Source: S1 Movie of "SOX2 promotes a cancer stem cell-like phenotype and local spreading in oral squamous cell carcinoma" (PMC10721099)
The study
The authors measure cancer stem cell marker genes in tumour core, close margin and distant margin tissue from patients with oral squamous cell carcinoma. They then transiently knock down one of these genes, SOX2, with siRNA in two human tongue squamous carcinoma cell lines, CAL27 and SCC15, and test migration, sphere formation and response to cisplatin.

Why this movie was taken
It is the control for the CAL27 wound healing assay. The cells were transfected with a negative control siRNA (cntr), not with SOX2 siRNA. A cell layer in a 6-well plate was scratched by hand with a pipette tip to leave a gap, then imaged by time lapse on a Leica THUNDER DMi8 microscope. Single greyscale panel, apparently phase contrast; no fluorescent marker is described. 10x magnification, scale bar 100 µm. The caption gives 72 h in total; there are 136 frames, no printed clock, and the frame interval is not stated.

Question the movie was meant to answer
How do control CAL27 cells at the edges of a scratch behave over 72 h, and does the width of the gap change?

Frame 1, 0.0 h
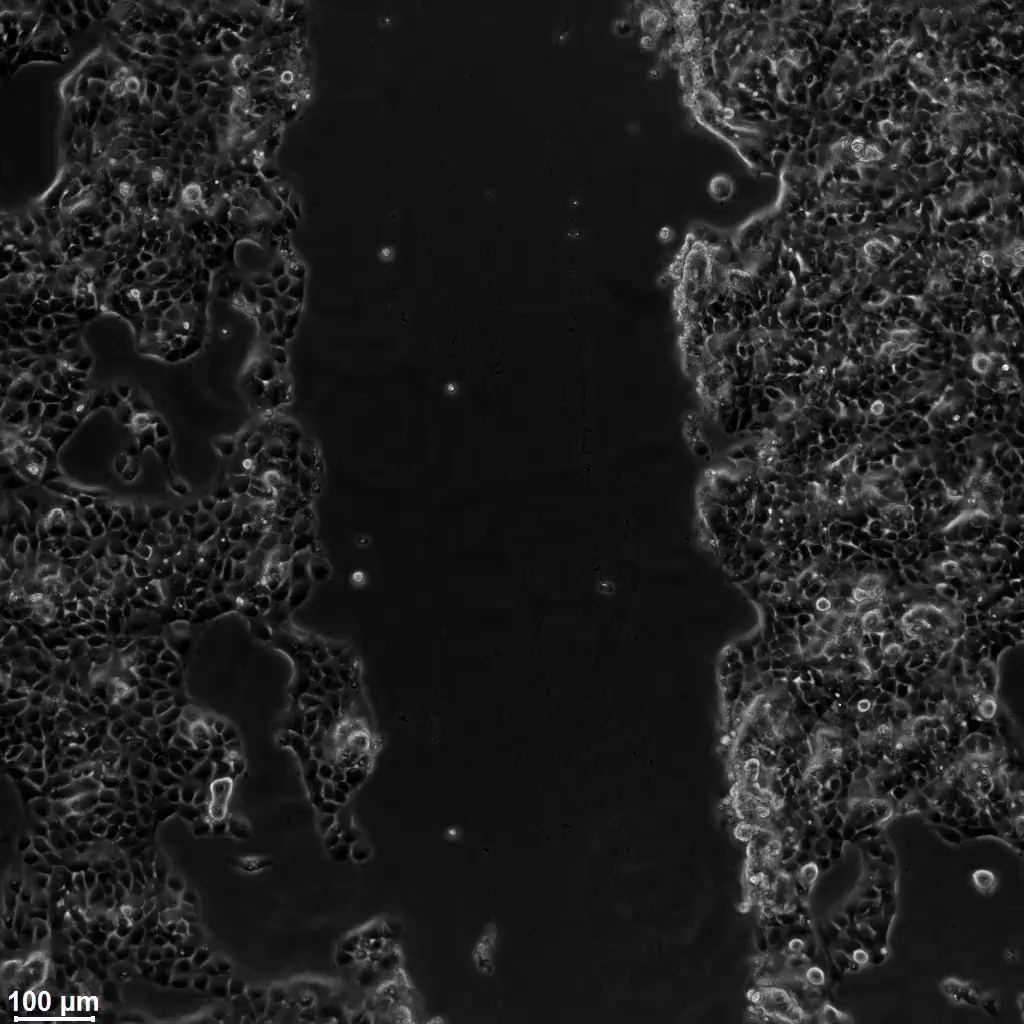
CAL27 cells are human tongue squamous carcinoma cells that still behave as an epithelium, packing into cobblestone sheets. In such sheets, E-cadherin junctions couple neighbours while integrins grip the substrate. From other epithelia, a scratch removes contact on one side: edge cells activate Rac, push out actin-driven lamellipodia and pull followers along through their junctions, while division adds cells behind them. The control siRNA should leave SOX2 intact, so this movie sets the baseline for how well these cells close a gap. Because proliferation was not reported as blocked, closure over 72 h could reflect both crawling and growth.

The sheet has just been wounded and has not yet organised a response. The two fronts face each other across roughly 450 µm of nearly bare substrate, holding only a few round, probably detached cells and fragments. The margin on the right is thick and refractile along much of its length, probably cells rolled up or damaged by the tip, and no broad, flat lamellipodia are evident on either side. The right sheet is denser, with round cells on top that may be mitotic, dying or loosely attached. The left sheet already contains smooth-edged cell-free holes, so it was not fully confluent, and its cells have free edges away from the wound too.

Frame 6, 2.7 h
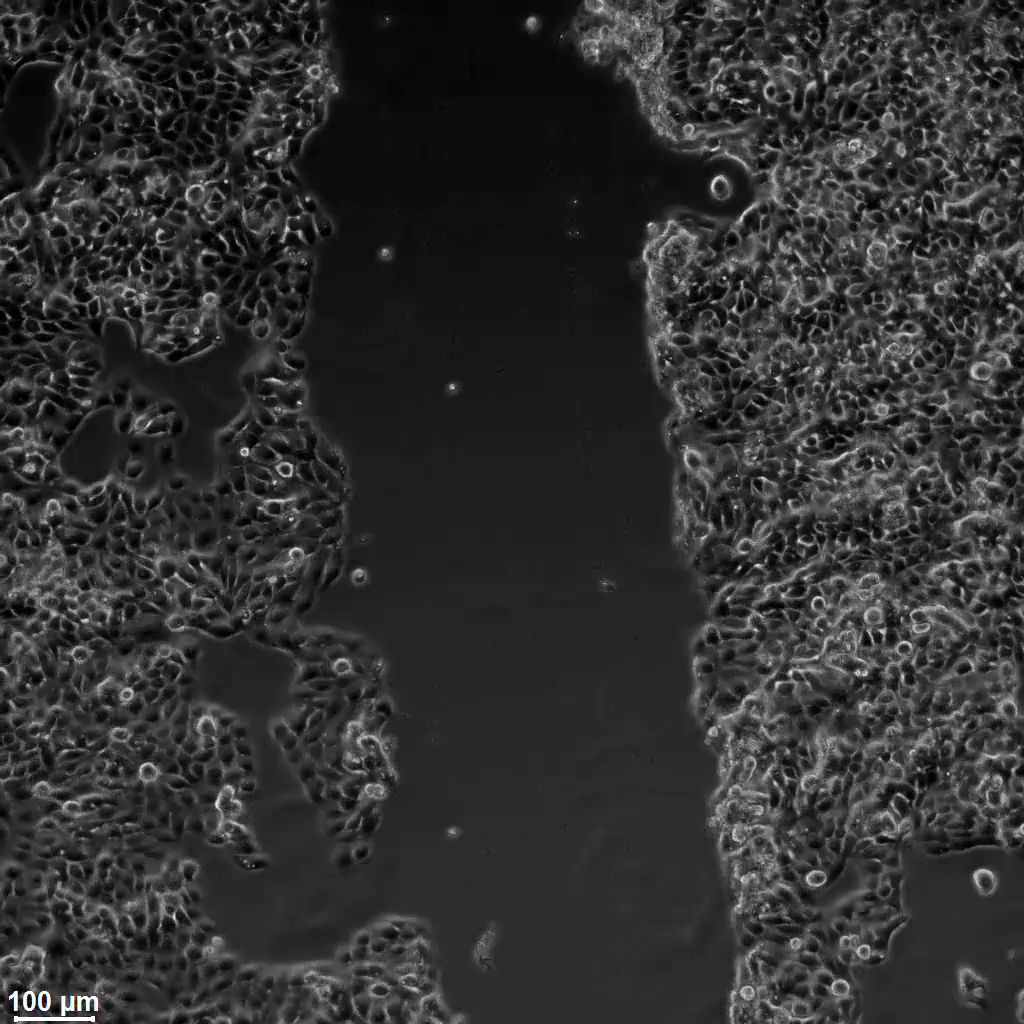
The CAL27 sheet has begun moving into the wound as a connected front, with almost no delay. Both margins advanced fairly steadily, the right one somewhat faster through the middle, narrowing the gap by about 50-60 µm there, or roughly 10 µm/h per side. Debris on the bare substrate stayed put, so the cells really moved. Few cell cycles could finish in under 3 h, so crawling and spreading probably account for most of this, with division adding little.

The deep concave notch halfway down the right margin narrowed to a slit and then filled. Cells closing in from both flanks, or a contractile actin cable along the curved edge, could do this; phase contrast cannot separate them. Parts of the thick right margin flattened into recognisable cells, suggesting respreading, though piled-up stretches remain. Left-sheet cells are elongating, some in fan-like arrays, consistent with tension through junctions. They also invade the older holes, so their migration is divided between free edges.

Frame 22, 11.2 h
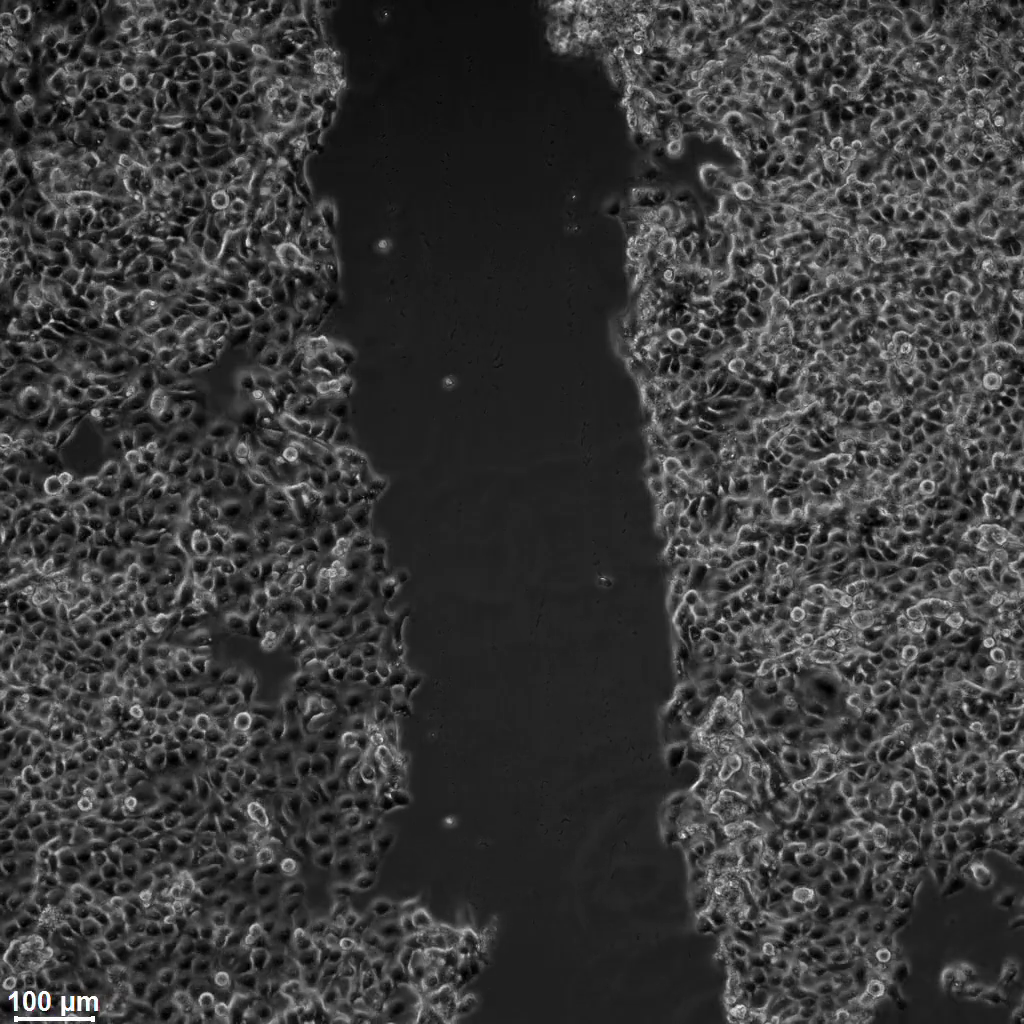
CAL27 cells are spending much of this interval repairing their own sheet while the wound edge creeps forward. The large holes and bays in the left sheet shrink or fuse shut as neighbours enter from several sides, and the isolated strip along its margin rejoins the main sheet. Small holes may close fastest because converging cells soon meet, restoring contact on all sides.

The main gap narrows by only about 50-80 µm, roughly 3-5 µm/h per side, slower than at the start. The left front now leads through the middle, while its upper part advances little. Early recoil or spreading may be exhausted, or migration into the holes may divert cells. Edges stay cohesive, with short protrusions but no long leader-cell fingers, consistent with intact junctions.

Lower-left cells look broader and flatter, so spreading probably helps cover area. Division is also plausible over 8 h, but one paired rounded doublet persists for hours, so such pairs do not prove mitosis.

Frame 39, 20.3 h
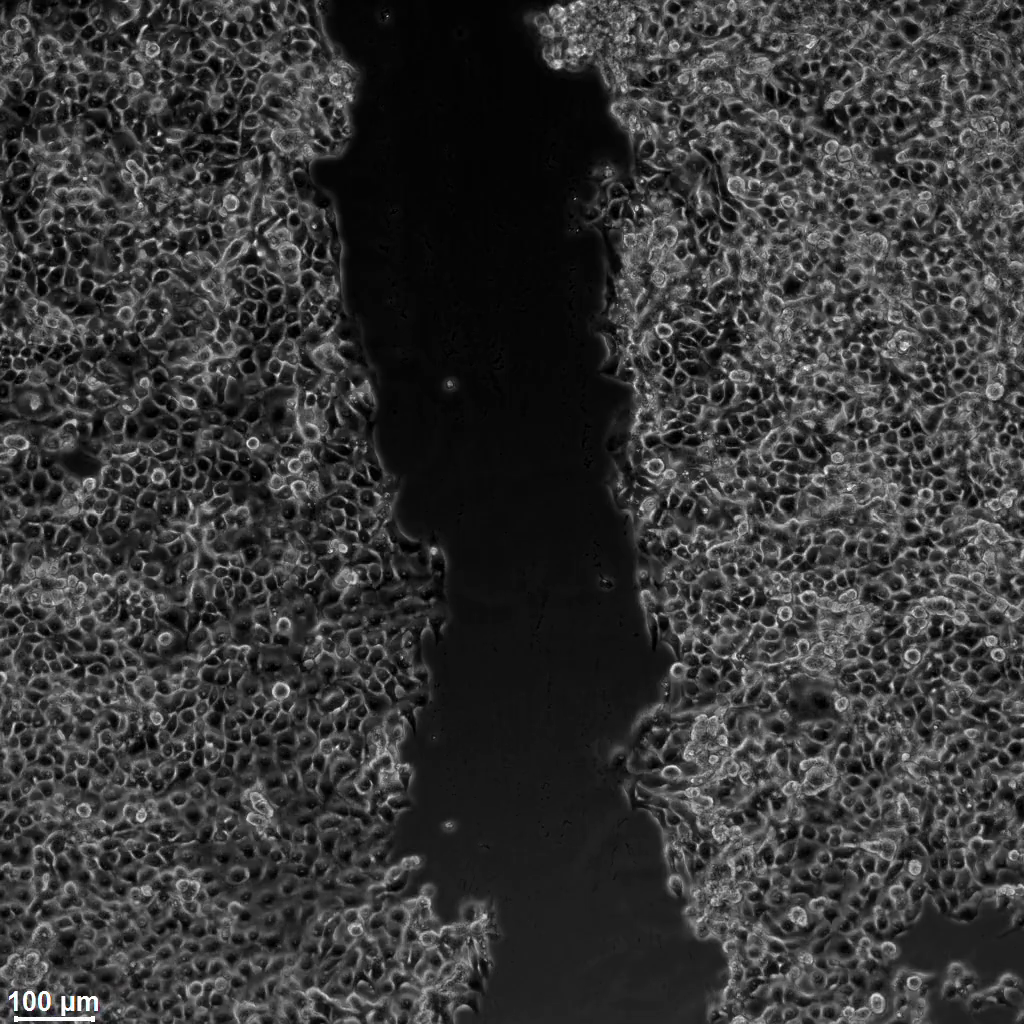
CAL27 cells have nearly restored continuity in the left sheet, and both fronts keep creeping inward as cohesive edges. The gap narrows by roughly 30-90 µm, about 2-5 µm/h per side, most through the middle and least near the bottom. With most older holes closed, the front still has not sped up, which weakens the idea that migration into holes was what slowed it.

Advance is now more uneven. On the right, two broad tongues of cells push out: one from the upper bay that has just filled, the other beside the piled-up lower margin, where elongated cells fan into the gap. Local release of crowding or active crawling could explain both. The upper left front stays smooth, perhaps held by an actin cable or by a thin lamella that phase contrast barely shows.

Cells behind the left front look smaller and more tightly packed, consistent with division or compression, so spreading alone is unlikely to supply the new coverage.

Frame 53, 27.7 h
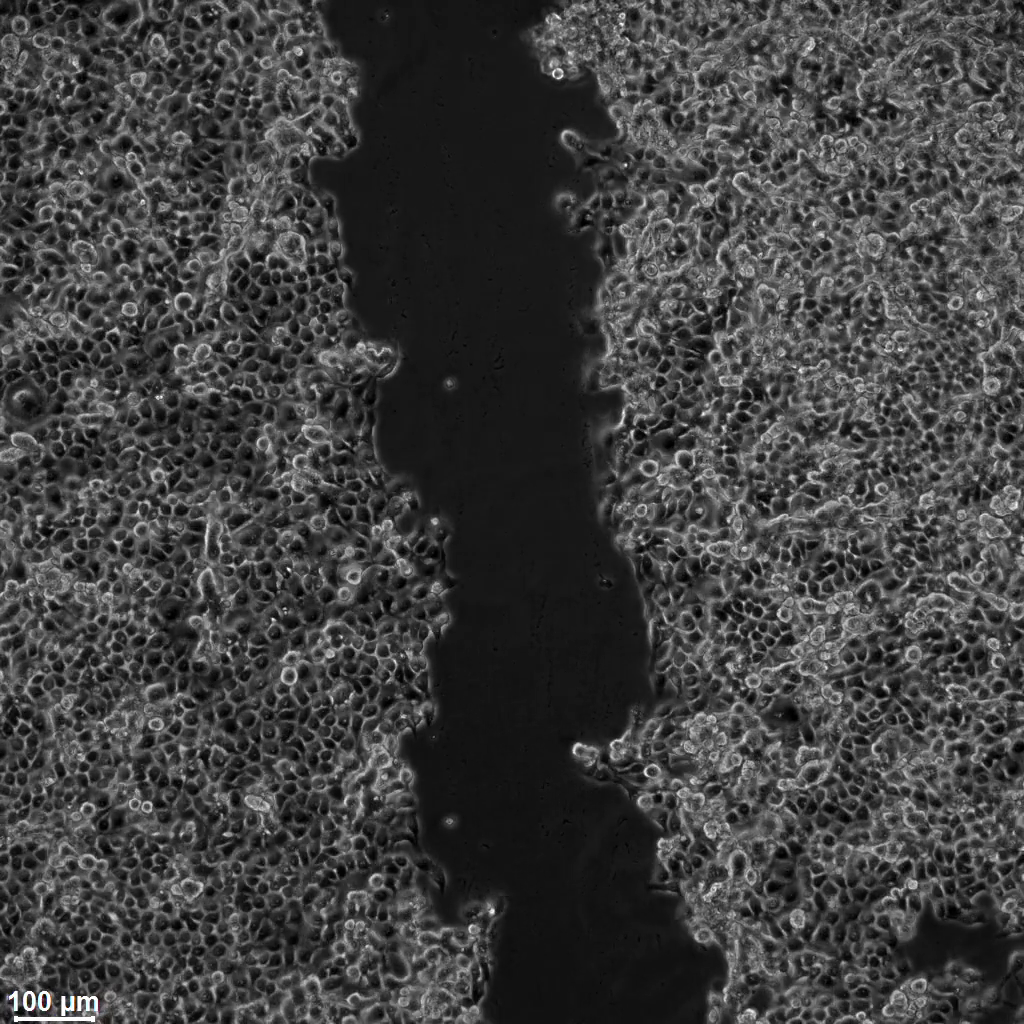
CAL27 cells now seem to be filling in the sheet more than advancing it. The main gap narrows by only about 25 µm on average, under 2 µm/h per side, from almost nothing at the top to about 40 µm at the upper right. Meanwhile, broad cells in the lower left sheet give way to smaller, tightly packed cobblestones. Since the front did not retreat, this denser packing implies more cells there, probably from division, although cells could also enter from outside the field. Growth is therefore not translating readily into forward movement, perhaps because edge cells are held back by their junctions or an actin cable, or adhere poorly.

Advance is local: the lower right tongue pushes out about 50 µm behind a tip cell with a thin lamella, a short finger emerges from the upper right margin, and a small clump juts from the left front. The tongue's flat tip cell rounds up at 26.7 h and is paired by 27.7 h. A rounded cell on the left edge also pairs at about 27 h and is flat again within about half an hour. Flat-to-round-to-paired sequences in attached cells fit mitosis best, so edge cells probably divide too.

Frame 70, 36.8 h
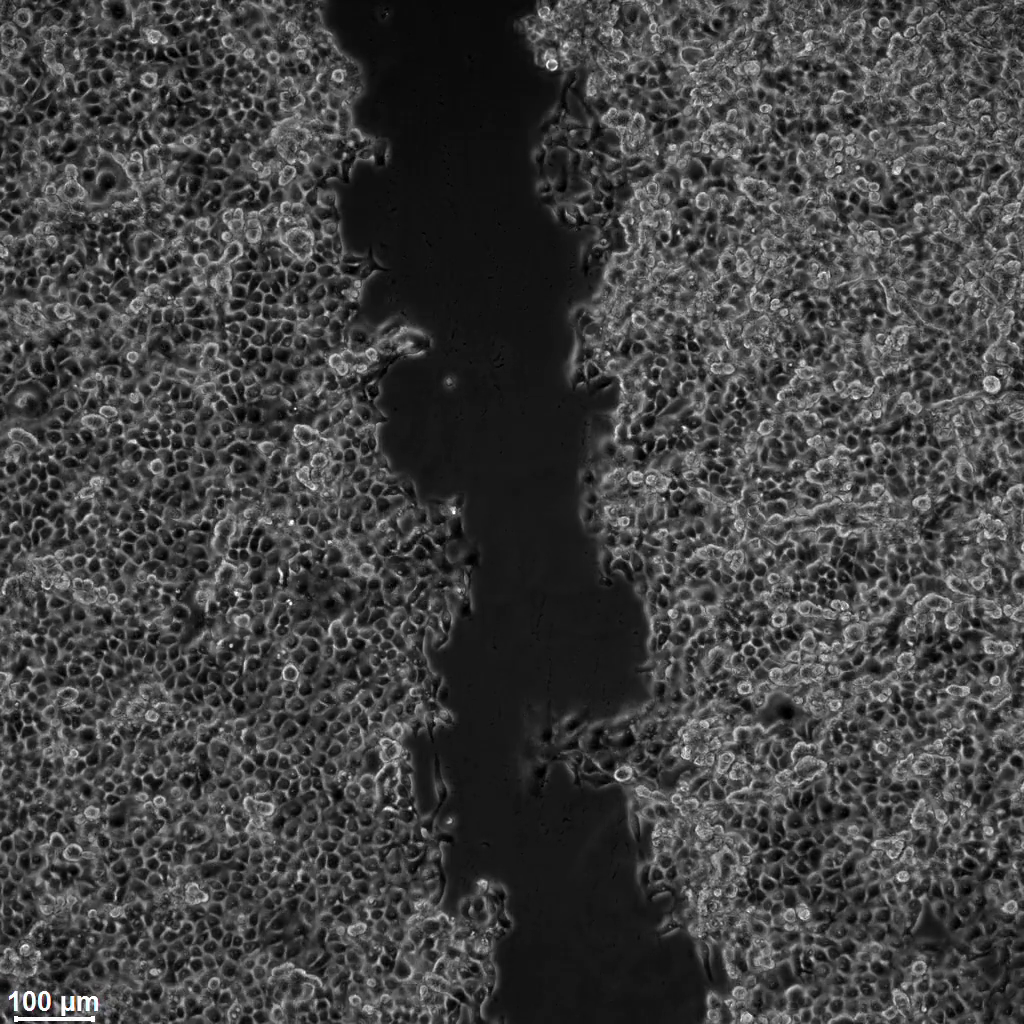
CAL27 cells now advance through local groups of active edge cells rather than as an even front. At the lower right tongue, the paired tip cells respread within about 1 h into flat cells, which completes a sequence that fits division of the leading cell. These cells then elongate with splayed protrusions, and the tongue crawls some 50-60 µm (6-7 µm/h) and broadens while staying attached to the sheet. This looks like leader-cell behaviour, carried on by the probable daughters, and perhaps favoured by weaker junctions or stronger Rac activity at the tip.

On the upper right, the short fingers spread and the bays between them fill, narrowing the gap there by up to 80 µm, yet other stretches barely move. Low motility everywhere is therefore unlikely to explain the slow front; something local probably restrains it.

On the lower left, slender cells stretch along the edge from both ends of a shallow bay and nearly join, leaving a cell-free slit behind them. They may be bridging the bay under tension. The lower right hole in the sheet has almost closed, so cells still repair internal gaps too.

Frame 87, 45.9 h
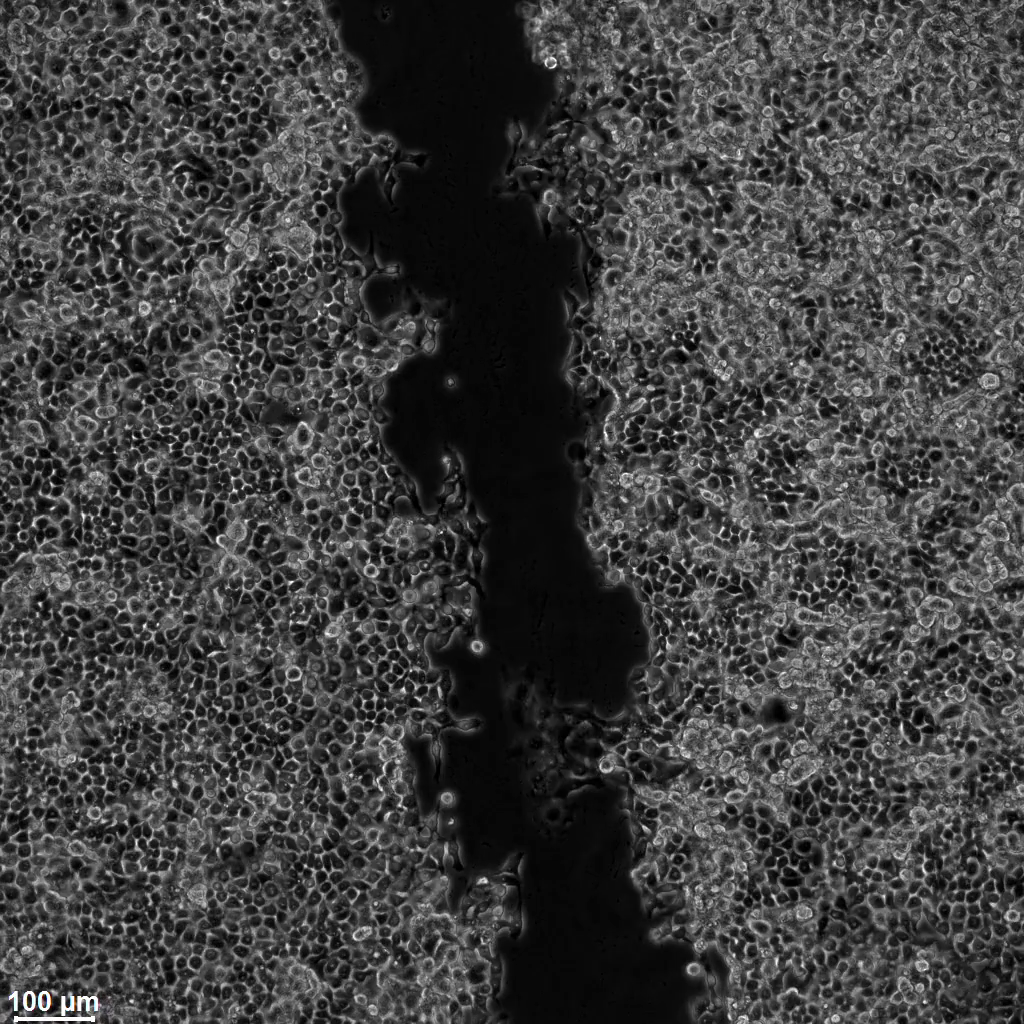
CAL27 cells keep closing the gap through protruding groups while the concave stretches between them stay nearly still. Opposing fingers on the upper margins advance by about 30-50 µm each, leaving roughly 100 µm between them. The lower right tongue broadens into flat cells, and its tip and a slender cell from the left front now lie within about 50 µm of each other. The middle left bay and the right bay above the tongue barely move. From other epithelia, concave edges often rely on actin cables, but that is a guess here.

Some motility runs along the margin: at the left mid-front, a chain of elongated cells extends about 50 µm parallel to the wound, leaving a notch behind it. The lower left slit also remains open, so bridging does not ensure filling. The jutting left clump flattens after about 43 h, probably converting piled-up cells into coverage. Cells round up on the left edge, which could be mitosis or detachment. The left sheet looks more tightly packed, but image contrast also changed.

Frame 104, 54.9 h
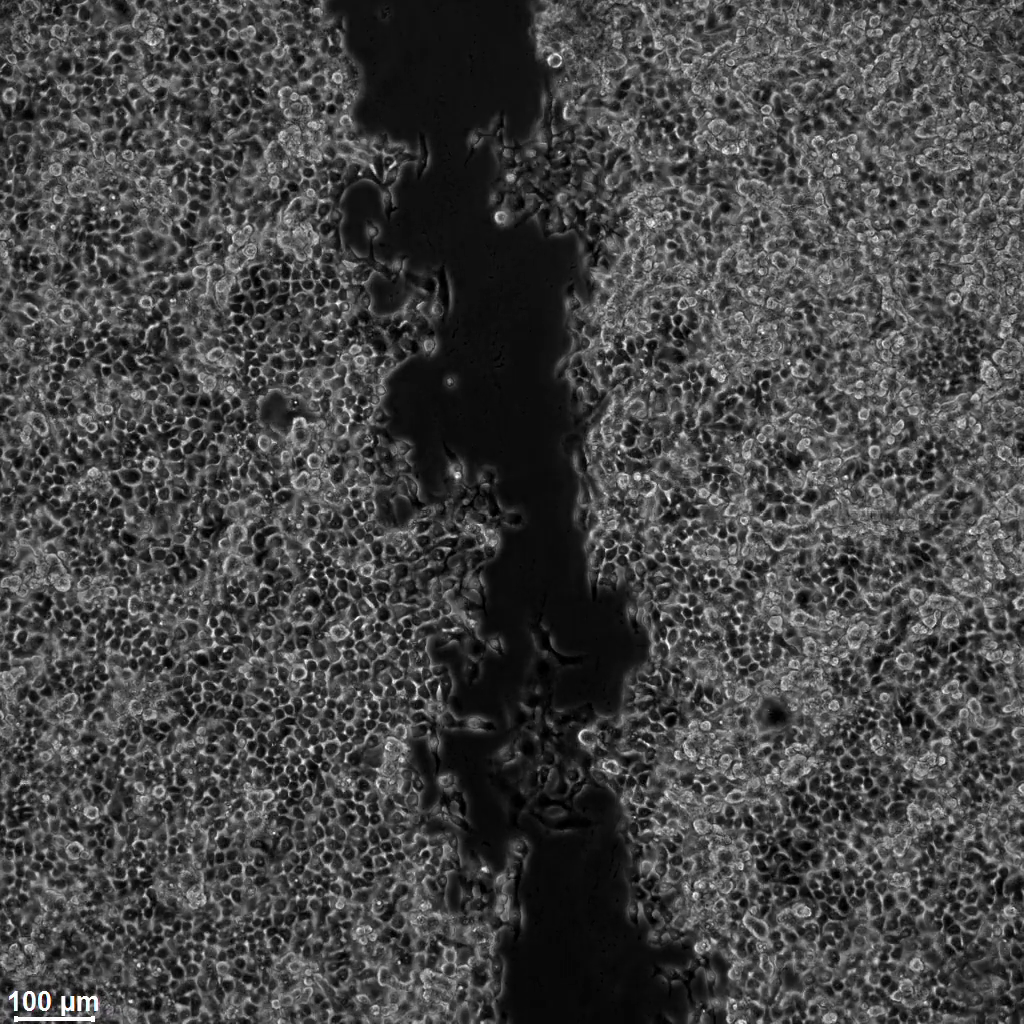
CAL27 cells now appear to divide at the gap itself as well as crawl into it. Two rounded cells on the left edge pair by 46.4 h and respread by about 48 h. At both ends of the lower right tongue, a flat cell rounds up by 49.1 h, pairs or becomes irregular within about an hour, then gives way to flat, spread cells. At the upper right tip, a rounded cell becomes two spread cells joined by a thin strand by 53.9 h, which resembles late cytokinesis. Attachment and respreading make mitosis likelier here than cell death, though chromosomes are not visible. Division may therefore supply cells directly to leading groups, not only from behind.

The tongue's upper cell then splays out and moves about 60 µm along the wound axis, so its motility is poorly directed across the gap. The tongue lies about 30 µm from the left slender cell and closer still to the left margin below it, but contact is not clear. Upper right and mid-left groups each advance roughly 40-50 µm, leaving about 50 and 80 µm respectively, whereas the middle bays barely move. The lower left slit fills only at its lower end and stays open above. A small gap inside the left sheet widens to about 45 µm, so neither bridging nor dense neighbours ensure filling.

